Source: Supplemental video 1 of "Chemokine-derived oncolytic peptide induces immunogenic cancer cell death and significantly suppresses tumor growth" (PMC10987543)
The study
The authors work with CKS1, a 24-amino-acid peptide derived from the CXCL1 chemokine and first described as anti-angiogenic. They test whether and how it acts directly on cultured cancer cells, using viability assays, electron microscopy and live imaging.

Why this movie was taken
To watch where the peptide is relative to a cancer cell over time. 4T1 mouse mammary carcinoma cells, in serum-free medium on a collagen-coated coverslip dish, were treated with 100 µM CKS1 tagged with FITC at its N-terminus. Green is FITC-CKS1, which is also present in the surrounding medium; no other marker is described, so the cells themselves carry no separate label. Single panel, live confocal imaging, a close-up view (Supplemental video 2 is the zoomed-out version). One frame every 10 s, 60 frames. The printed clock (min:s) gives time after peptide addition and runs from 05:00 to 14:50. Scale bar 10 µm.

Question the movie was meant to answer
How is the labelled peptide distributed in and around the cell, and does this, or the cell's appearance, change over time?

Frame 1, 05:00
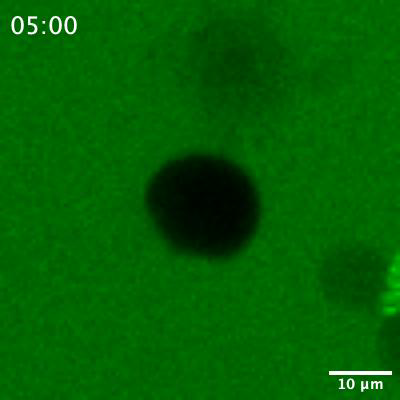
The 4T1 carcinoma cell is keeping FITC-CKS1 out five minutes after the peptide was added: its interior is almost free of signal, while the medium around it is evenly filled. An intact plasma membrane is a lipid bilayer that blocks most charged, water-soluble peptides of this size, so a 24-residue peptide would normally enter slowly by endocytosis, or faster if it binds, inserts into or permeabilises the membrane. Because the cell has no label of its own, it acts as a negative space in which any peptide that gets in should show up. The experiment tests which of these happens, and whether the cell changes shape along with it.

At present the membrane barrier appears to hold. The cell is about 18 µm wide and rounded, with a smooth outline and no blebs. It may be only loosely attached to the collagen, or cut above its base; this optical section cannot tell. FITC-CKS1 forms no rim at the surface above the level in the medium, so strong surface accumulation is not evident, though weak binding could be hidden by the bright bath. Fainter shadows nearby are probably cells mostly outside the focal plane. Beside one, concentrated FITC-CKS1 clumps could be peptide aggregates or peptide gathered on or in another cell.

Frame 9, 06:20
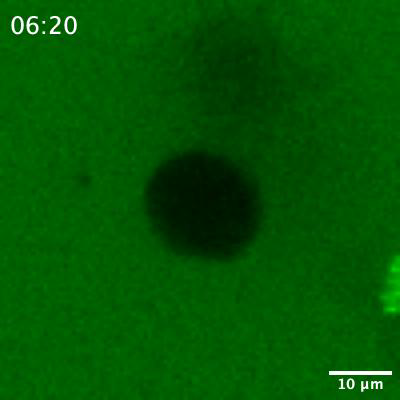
The 4T1 cell's plasma membrane is starting to give way. Its interior stays at about a tenth of the bath level for most of this interval, then rises to about a quarter in the last 10 to 20 seconds. The signal is diffuse with no puncta, so it does not look like uptake into endosomes. FITC-CKS1 seeping through damaged membrane into the cytoplasm would fit better.

The cell also widens slightly as the leak starts, from about 17.2 to 17.8 µm, as expected if salt and water enter faster than large molecules can leave. In cells treated with the pore-former nystatin, such swelling is thought to stretch the membrane until it opens and ejects contents (PMC5082891).

At 06:20 the medium next to the cell, on the side toward its upper neighbour, abruptly dims by about a fifth, while medium on the far side barely changes. This is probably a burst of escaping cytoplasm that dilutes, binds or optically masks the peptide. A focus shift is unlikely because other cells in the wider view keep their size and sharpness. The upper neighbour could be the source instead, but only this cell's interior changes at the same moment.

The faint shadow beside the peptide clumps has been fading steadily since 05:00, so it may be a separate cell or cell fragment filling with peptide on its own schedule. The main cell has no clear bleb yet.

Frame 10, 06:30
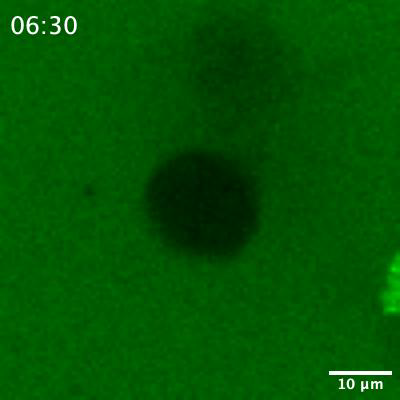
The 4T1 cell is letting FITC-CKS1 leak in: its interior has risen from about a quarter to a third of the bath level in these 10 s, while the medium has not brightened. Brighter illumination or more peptide in the bath would not explain this. The interior is still far darker than the medium, so the membrane remains a partial barrier.

The rise is spread through the cell without an obvious bright entry site. A small free peptide should cross a cell this size within seconds, so slow passage through a few or small membrane defects, followed by fast mixing, could give this pattern.

The dim cloud in the medium beside the cell, toward the upper neighbour, persists at about a fifth below the bath. It should disperse quickly unless it is fed, so cytoplasm is probably still escaping from that side. Material leaving here while peptide enters would place at least one large breach there, although the movie cannot show the hole itself.

The cell stays round at about 18 µm, slightly wider than before the leak, with no clear bleb. It has therefore swollen only modestly.

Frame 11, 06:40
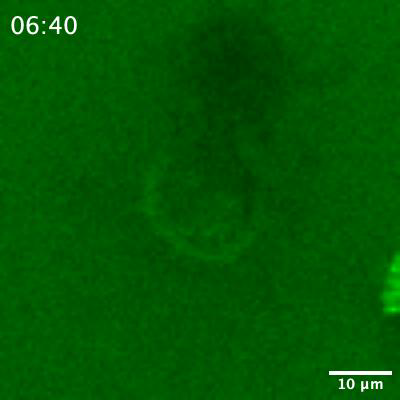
The 4T1 cell's plasma membrane has failed as a barrier: within 10 s, FITC-CKS1 has risen from about a third of the bath level to nearly equal to it across most of the interior. Endocytosis would be far too slow and would give puncta. Abrupt permeabilisation fits better, with the earlier leak as its prelude.

FITC-CKS1 now also exceeds the bath level in a partial rim along the cell edge facing away from the upper neighbour, and in faint strands just inside it. Free diffusion can only equalise concentrations, so the peptide is probably binding membranes or other cell material, perhaps sites exposed by the damage. A narrow zone on another side stays darker, so filling or access is uneven.

The dim cloud in the medium has weakened to roughly a tenth below the bath, so the escape of cytoplasm is probably slowing as inside and outside equalise. The upper neighbour still appears as a dark shadow, with no sign of filling. The rim keeps roughly the original outline, so permeabilisation came without obvious collapse.

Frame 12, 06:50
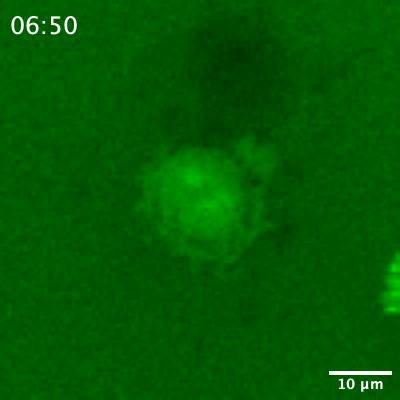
The 4T1 cell is now accumulating FITC-CKS1 rather than just equilibrating with the medium: within 10 s its interior has gone from about bath level to about 1.6 times bath in its centre. Peptide must be pouring through a permeabilised membrane and being held by binding sites inside.

FITC-CKS1 is strongest in a rounded region about 13 µm across, with two brighter patches, surrounded by a dimmer, strand-like zone. This is probably the nucleus with nucleoli inside the cytoplasm; its size is within the range of dye-stained 4T1 nuclei in another movie of this study, but there is no nuclear marker here. RNA and DNA would be plausible binding sites: in yeast, another FITC-tagged membrane-active peptide gathers on nuclear nucleic acid (PMC5333355). If so, the nuclear envelope offers little resistance, as expected for a small peptide that fits through nuclear pores.

The cell edge is now ragged, and a labelled lobe stands out on the side where the medium had dimmed, possibly a bleb forming at the weakened membrane. Small dark pockets beside it still exclude peptide. The upper neighbour remains dark.

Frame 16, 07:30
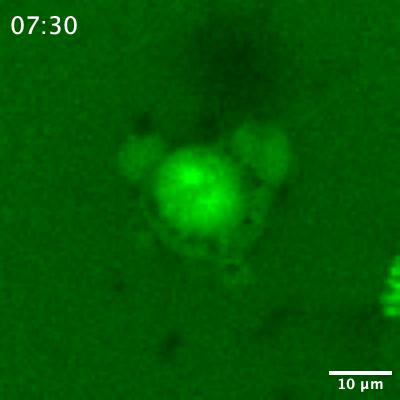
The 4T1 cell is now blebbing while FITC-CKS1 concentrates in its probable nucleus. The lobe noted earlier now looks like a true bleb: it has enlarged into a smooth, double-lobed swelling, and a second bleb has appeared on the opposite shoulder and grown to about 8 by 6.5 µm. A smaller protrusion, enclosing a peptide-free spot, also appears on the side away from the upper neighbour. The two large blebs do not retract over these 40 s. Membrane has probably detached from the actin cortex, with water and salt entering through the leaky membrane to inflate it, though residual cortical contraction could contribute. Because the blebs stay rounded, the membrane is probably perforated rather than dissolved.

FITC-CKS1 reaches about 1.4 times bath in the blebs, but 2.3 times bath in the nucleus-like body, which is about 12 µm wide. Its two patches remain brightest, strengthening the case for binding in nucleoli, and the overall rise slows to a plateau by the end. The surrounding cytoplasm retains little excess peptide, and its small dark pockets may be organelles or vacuoles that remain sealed.

Small peptide-free specks appear in the medium within about 30 s of the flooding, mostly on the side away from the upper neighbour. They may be organelles or vesicles released from this cell, though some could have drifted in. The upper neighbour stays dark.

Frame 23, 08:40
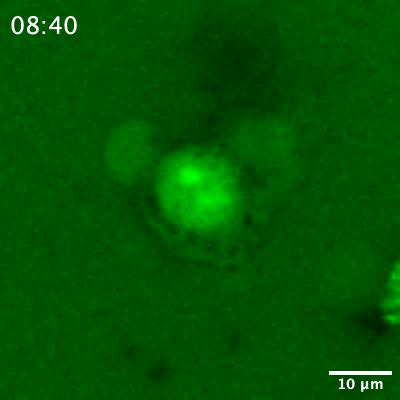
The 4T1 cell's blebs are still inflating, but FITC-CKS1 inside them is fading toward bath level. One bleb grows from about 8 to 9.5 µm along its long axis, and by about 08:20 the double-lobed swelling opposite has become one smooth dome. That dome falls from about 1.4 to 1.1 times bath, while the other bleb loses less. The earlier excess was probably peptide bound to soluble cytosolic material. Incoming water would dilute this material, and some may also escape through the damaged membrane. Thinning could contribute, but continued rounding argues against complete membrane dissolution. The small third protrusion fades out by 08:40.

FITC-CKS1 remains strongly concentrated in the probable nucleus, which stays about 12 µm wide while its two nucleolus-like patches hold their positions. This supports retention on fixed binding sites. Its signal holds until about 08:10 and then starts to fall, through bleaching or loss of bound peptide. Cytoplasmic strands also fade toward bath level, though dark pockets persist.

The upper neighbour still excludes peptide. A faint rounded body beside the peptide clumps now lies slightly above the bath in the place of the earlier fading shadow, so a second cell, or a bleb from one, has probably filled with peptide and bound a little. A peptide-free patch also opens beside the clumps, perhaps debris or a cell remnant settling there.

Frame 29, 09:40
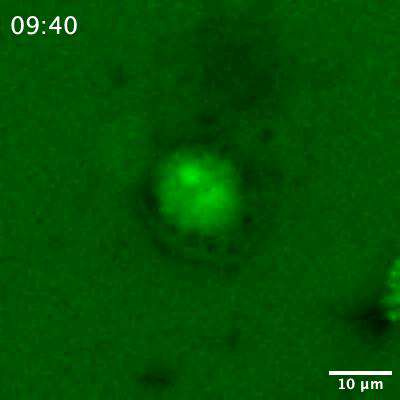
The 4T1 cell's blebs are losing the last of their excess FITC-CKS1, and they lose it separately. The one beside the upper neighbour reaches bath level by about 09:00 and then darkens to about a fifth below it, while the other is still slightly above bath at 09:40. The longer-lasting bleb keeps its size and shifts slightly outward, so retraction is unlikely. The gradual fade suggests that peptide-binding cytosolic material is leaking out or being diluted, although late rupture is possible. Because the first bleb's place goes below the medium, something that excludes peptide, or holds faded peptide, still occupies it.

The surrounding cytoplasm no longer shows its labelled strands and now lies about a fifth below bath level, probably because remaining organelles and vesicles take up space that peptide cannot enter. Small dark spots persist near the fading blebs, one of them in the same place since about 08:20, so at least that one is held rather than drifting.

The probable nucleus stays about 12 µm wide and keeps both nucleolus-like patches, but falls from about 2.2 to 1.8 times bath. Another filled cell in the wider view, under the same scanning, loses very little in this minute. Bleaching alone is therefore unlikely; bound peptide, or the material that binds it, is probably leaving this more widely opened cell.

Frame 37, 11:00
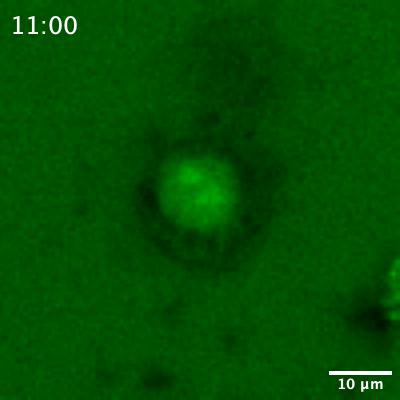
The permeabilised 4T1 cell is now mostly losing bound FITC-CKS1 signal rather than changing shape. The probable nucleus falls from about 1.8 to 1.5 times bath while the medium holds its level, yet it stays nearly 12 µm wide with both nucleolus-like patches in place. The patches fade along with the material around them, which fits gradual release from fixed sites, with some bleaching, better than nuclear breakdown.

The surrounding cytoplasm becomes a more distinct dark halo, about a third below bath, except for a faint strand below the nucleus. As bound signal fades, the space occupied by organelles and cytoskeleton probably shows more clearly as peptide exclusion. Partial membrane resealing followed by bleaching inside could also contribute, but is less likely without independent evidence.

The longer-lasting bleb fades through bath level at about 10:40, which removes its outline for now without showing that its membrane has gone. Away from the cell there are two kinds of dark speck: some drift past at several micrometres per frame, while a few have stayed fixed since about 08:20 to 08:30. The fixed ones have probably settled on the dish and could be vesicles or organelles from this or other dying cells. The upper neighbour's shadow is diffuse but shows no filling.

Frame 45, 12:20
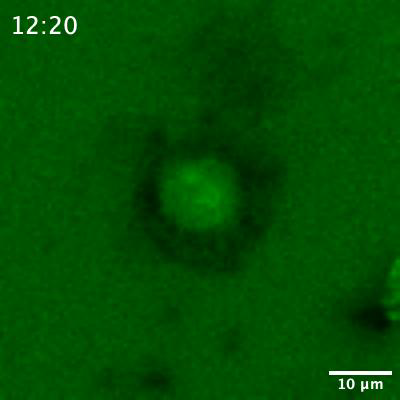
The permeabilised 4T1 cell keeps losing bound FITC-CKS1 signal, with no new change in its form. The probable nucleus dims gradually from about 1.5 to 1.3 times bath, with no sudden drop, and stays nearly 12 µm wide. Its two nucleolus-like patches keep their places; one blends somewhat into its surroundings while the other keeps its contrast, so their binding sites may not be identical. The nucleus fades faster than a filled cell elsewhere in the wider view and much faster than the nearby peptide clumps, which lose only a few per cent. Bleaching may contribute, but release of peptide or of its binding partners from this cell is probably the larger part.

The cytoplasm has darkened into a more continuous halo, and the faint strand below the nucleus has gone. This probably exposes how much space its organelles and cytoskeleton deny to the peptide, though trapped, faded peptide could add to it. The longer-lasting bleb has now reappeared as a faint rounded area about a tenth darker than the medium. Its membrane, or material inside it, has therefore persisted after its bound signal was lost. The upper neighbour still shows no filling.

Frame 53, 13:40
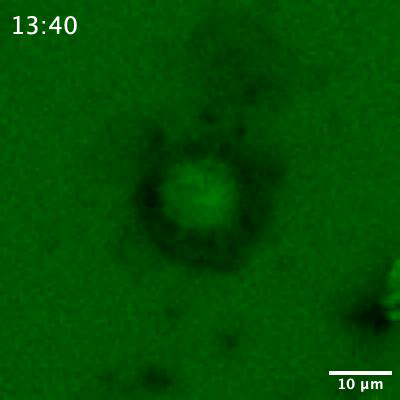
The permeabilised 4T1 cell is now close to a static remnant, with its bound FITC-CKS1 signal still draining away. The probable nucleus dims gradually to only slightly above the medium, yet stays 11.5 to 12 µm wide. Its two nucleolus-like patches have not moved, but one has nearly merged with its surroundings while the other keeps its contrast. Uniform bleaching would dim both alike, so the patches probably differ in how tightly they hold the peptide or in how much binding material they keep.

The cytoplasm still forms a dark halo, a little under half below the bath, with a fairly clear lower boundary, so the cell's peptide-excluding material has not dispersed. The faint dark outline of the longer-lasting bleb also remains. Several small dark spots between this cell and its upper neighbour stay in place, at least one of them since about 08:20, while others have become clear only recently. They are probably tethered vesicles, organelles in persistent bleb remnants, or thin cell processes. The upper neighbour remains a diffuse shadow and shows no filling.

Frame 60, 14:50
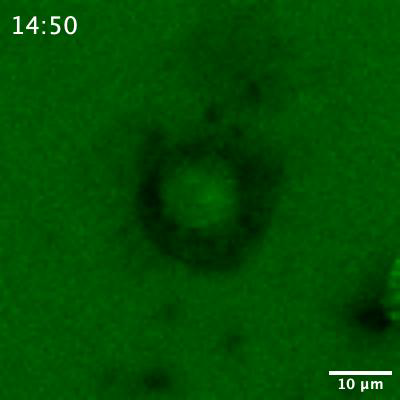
The permeabilised 4T1 cell ends the movie as a stable remnant, with its excess FITC-CKS1 signal almost gone. The probable nucleus falls to just below bath level, but one nucleolus-like patch still stands slightly above it. Chromatin and protein occupy some of the nuclear volume, so nearly matching the bath probably means that some labelled peptide is still bound there. Its width, about 11.5 µm, is only slightly less than when it filled, so the signal loss still fits slow release, with some bleaching, better than nuclear breakdown.

The cytoplasmic halo, now about half the bath level, the faint bleb outline and the small dark spots toward the upper neighbour keep their places, supporting tethered material over drifting debris. The neighbour's diffuse shadow shows no filling after nearly 15 minutes in the same peptide, though it is out of focus. In the wider view two sharply focused cells also remain dark, so cells do differ in how long they resist.

Overall, this cell excluded peptide, leaked and swelled slightly, apparently vented cytoplasm on one side, flooded within tens of seconds, then blebbed. That order fits membrane failure driving the blebbing, but without an untreated or FITC-only control the movie cannot prove CKS1 caused it.

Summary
The 4T1 cell's plasma membrane held back FITC-CKS1, then failed within tens of seconds. At 05:00 the rounded cell was nearly free of peptide. At about 06:10 it began to leak and widened slightly, from 17.2 to 17.8 µm. At 06:20 the medium on one side of it dimmed by about a fifth, probably from escaping cytoplasm. By 06:40 the interior had almost reached bath level, with no puncta to suggest endocytosis. By 06:50 FITC-CKS1 exceeded the bath, so something inside was binding it. It concentrated in a body 12 to 13 µm wide, probably the nucleus, with two nucleolus-like patches, and reached about 2.3 times bath by 07:30.

Two large blebs became clear by 07:30 and enlarged until about 08:40, probably as water and salt entered and membrane detached from the cortex. Their excess peptide faded separately, by about 09:00 and 10:40, consistent with dilution or loss of soluble binding material; one then reappeared as a faint dark outline that lasted to the end. The nuclear signal declined from about 08:10 to just below bath level by 14:50, mainly through loss of peptide or its binding material, probably with some bleaching, while the nucleus-like body narrowed only slightly. The cytoplasm remained as a peptide-poor halo at about half the bath level.

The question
The movie answers the distribution question clearly for one cell. FITC-CKS1 starts outside (05:00), floods in (06:10 to 06:50), gathers in the probable nucleus and more weakly in blebs (07:30 to 08:40), then declines to near bath level in the nucleus and well below it in the cytoplasm (11:00 to 14:50). Appearance changes too: the round cell swells slightly as it leaks, blebs after peptide entry, then becomes a stable remnant.

It answers only partly where the peptide sits, since no nuclear or membrane marker is described. A clear surface coat is not seen before entry; only a partial rim appears at 06:40, as the cell floods. The movie does not show whether CKS1 caused the failure. Companion movies with untagged CKS1 show 4T1 cells blebbing and losing calcein, so the tag is probably not required, but untreated and FITC-only controls are still needed.

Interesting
1. The cell resisted 100 µM peptide for over six minutes, then failed abruptly. In the wider view some cells were filled by about 05:00, others filled at different times up to about 12:00, and two focused cells were still dark at 14:50. This could mean a threshold of membrane damage that differs between cells. Confidence is high that timing differs and low for why. Test: measure entry times across many cells, with a membrane-impermeant dye and several doses.

2. The medium beside the cell dimmed just before flooding, and at least two other cells in the wider view show a similar cloud before they fill. Swelling followed by a tension rupture that ejects contents has been proposed for the pore-former nystatin (PMC5082891). Confidence is moderate for a burst of escaping cytoplasm and low for how it dims the peptide. Test: image a cytosolic protein reporter beside FITC-CKS1, with and without osmotic protectants.

3. FITC-CKS1 appears to bind nuclear and nucleolar material, perhaps RNA or DNA, as another FITC-tagged peptide does in yeast (PMC5333355). Binding is well supported; its location is probable. Filled cells under the same scanning lose their signal at different rates, so bleaching alone does not explain the fading. Test: add a nuclear dye and nucleolar marker, treat permeabilised cells with RNase or DNase, use FRAP, and vary laser exposure.

